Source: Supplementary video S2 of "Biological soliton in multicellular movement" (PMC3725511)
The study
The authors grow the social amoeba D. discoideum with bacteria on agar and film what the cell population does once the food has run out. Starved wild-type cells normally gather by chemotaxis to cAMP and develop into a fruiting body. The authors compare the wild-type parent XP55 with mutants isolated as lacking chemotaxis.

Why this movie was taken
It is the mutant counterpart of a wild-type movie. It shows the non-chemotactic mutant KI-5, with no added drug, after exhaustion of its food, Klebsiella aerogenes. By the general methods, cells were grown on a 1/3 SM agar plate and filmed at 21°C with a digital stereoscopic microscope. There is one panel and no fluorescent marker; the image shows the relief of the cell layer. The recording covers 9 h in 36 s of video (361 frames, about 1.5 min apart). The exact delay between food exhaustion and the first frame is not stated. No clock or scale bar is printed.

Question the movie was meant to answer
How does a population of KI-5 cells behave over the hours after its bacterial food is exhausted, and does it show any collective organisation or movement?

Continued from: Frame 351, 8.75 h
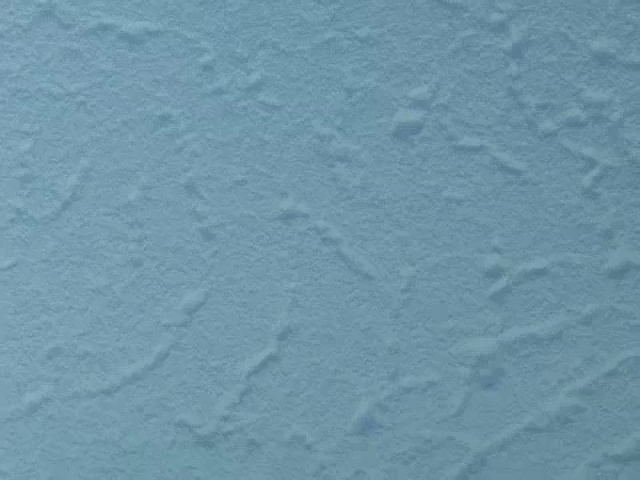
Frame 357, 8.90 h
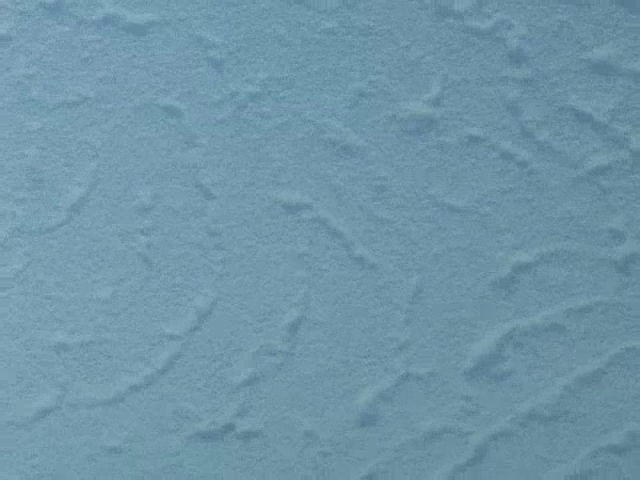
The KI-5 cells keep their travelling fronts, and near the upper edge two colliding groups have come through each other. The ridges that lay superimposed at 8.45 h are separate again by about 8.85 h, each on its original heading and beyond where the other came from. Single cells are unresolved, so the cells may have crossed, or each front may have re-formed from the other's cells.

The opposite flank now shows order of its own. The gap below the arc's upper clump closes by about 8.80 h, and the arc edges convex side first as one long curve, with a smaller arc behind it on nearly the same heading. Neighbouring groups probably align through contact, but a shared local cue is not excluded. Near the lower edge, the arch ahead takes in its adjoining clump by about 8.88 h, while the long front curves around its raised patch. Fading video texture helped fake such repairs before, so I trust their steady advance more than their smoothness.

Between the middle and lower edge, the straight ridge shows gaps again by 8.90 h, but its pieces stay in line and move on together. KI-5 thus shows lasting regional movement without visible streams or centres, which fits organisation that does not rely on cAMP chemotaxis.

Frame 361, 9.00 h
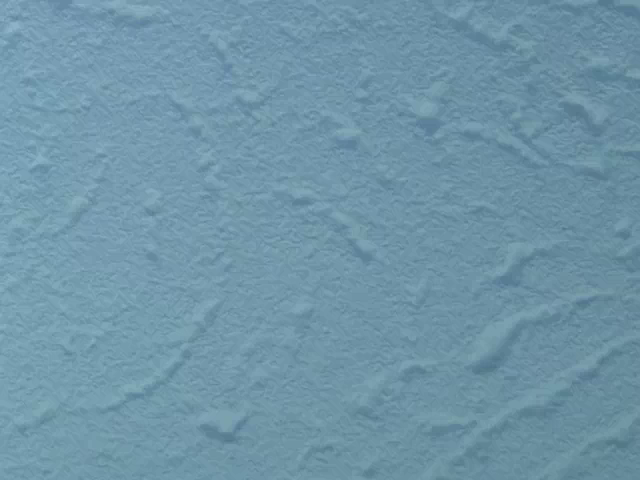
The KI-5 cells end the film still travelling in local groups. Near the upper edge, separate ridge pieces draw together from about 8.95 h into one longer slanted ridge, before the 9.00 h video refresh, so the joining is probably real. A neighbouring long ridge shortens into a thick clump, while pieces between the middle and lower edge contract into a compact one. Cells probably adhere in both cases, or groups with different headings overlap for a time.

Near the lower edge, the ridge behind advances unbroken, and the long front now contains its raised patch as a broad stretch at one end, so some collided cells may have merged with it. The refresh shows the arch ahead as a clump with a thin arm and the smaller opposite-flank arc as beads; I overstated the continuity of both.

Over nine hours, KI-5 developed moving, regional order without visible streams or aggregation centres. Opposite headings were evenly matched at first; by the last hour about two thirds of the moving relief heads toward the upper edge, so a majority direction is emerging. That fits short-range contact guidance, which this film alone cannot prove.

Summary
Starved wild-type Dictyostelium cells relay cAMP, crawl toward it in streams and build fruiting bodies. KI-5 cells lack chemotaxis, so any order must come from another cue, probably contact between neighbours. From the first hour the lawn is already in motion: small bumps drift in all directions at one similar pace while the broader relief levels out, reaching its smoothest state at about 1.5–1.8 h. The layer then coarsens steadily, and from about 3.6 h small groups travel in straight lines for half an hour or more. From about 5.05 h, and clearly by 5.62 h, discrete clumps and short ridges stand out; after about 6.2 h they lengthen. Ridges move broadside at a nearly constant pace, about 15% of the field's height per hour, and some persist for three hours. Near the lower edge three roughly parallel fronts follow one another, the first from about 5.7 h; arcs on the opposite flank move the other way. Groups repeatedly meet, overlap as clumps and separate. No aggregation centres, converging streams or fruiting bodies appear, whereas in the companion wild-type movie branching streams converge on a centre within about five hours of recording.

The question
KI-5 cells do not stay disordered after food runs out: they form ridges that travel broadside as collective units. The movie answers this clearly. Order is regional, but opposite headings that were evenly matched at the start give way to about two thirds of the moving relief heading toward the upper edge by the last hour. The mechanism is answered only partly. Missing streams and centres fit movement without chemotaxis, but single cells are unresolved and contact guidance is inferred; in later work KI cells follow the tails of neighbours they touch, and cells lacking the adhesion protein TgrB1 form no bands (PMC7213982). The unknown starvation time prevents a precise developmental age for the onset.

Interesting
1. Groups pass through one another. Near the upper edge, two ridges with opposite headings coincide at about 8.3–8.5 h and re-emerge by 8.85 h, each on its original course and pace. Confidence is high for the ridges, and bands of these cells are known to behave this way (PMC7213982); whether the cells themselves cross is open. Differently labelled colliding groups, filmed at single-cell resolution, would decide.

2. The pace is set early and hardly changes. Bumps in the first hour, short ridges at 5 h and long fronts at 9 h all travel at similar speed, slightly slower late on. What grows is the size, lifetime and shared direction of groups. Ridges may be density waves that recruit cells ahead and shed them behind, as reported for KI bands (PMC7213982). Confidence is high for the pace, moderate for turnover here. Photoconverting cells within one ridge would show whether they stay.

3. Many clumps and breaks are encounters. The thick clump beside the middle at 8.05–8.15 h and the broken look of the upper-edge ridge at 8.60 h mark groups overlapping or separating, and an arc that seemed to fall apart at 7.45 h kept its course to 8.90 h. Confidence is moderate, because video smoothing and side lighting hide thin stretches. Varying cell density, or disrupting TgrB1/TgrC1 adhesion in KI-5, would test how contact sets group size and survival.

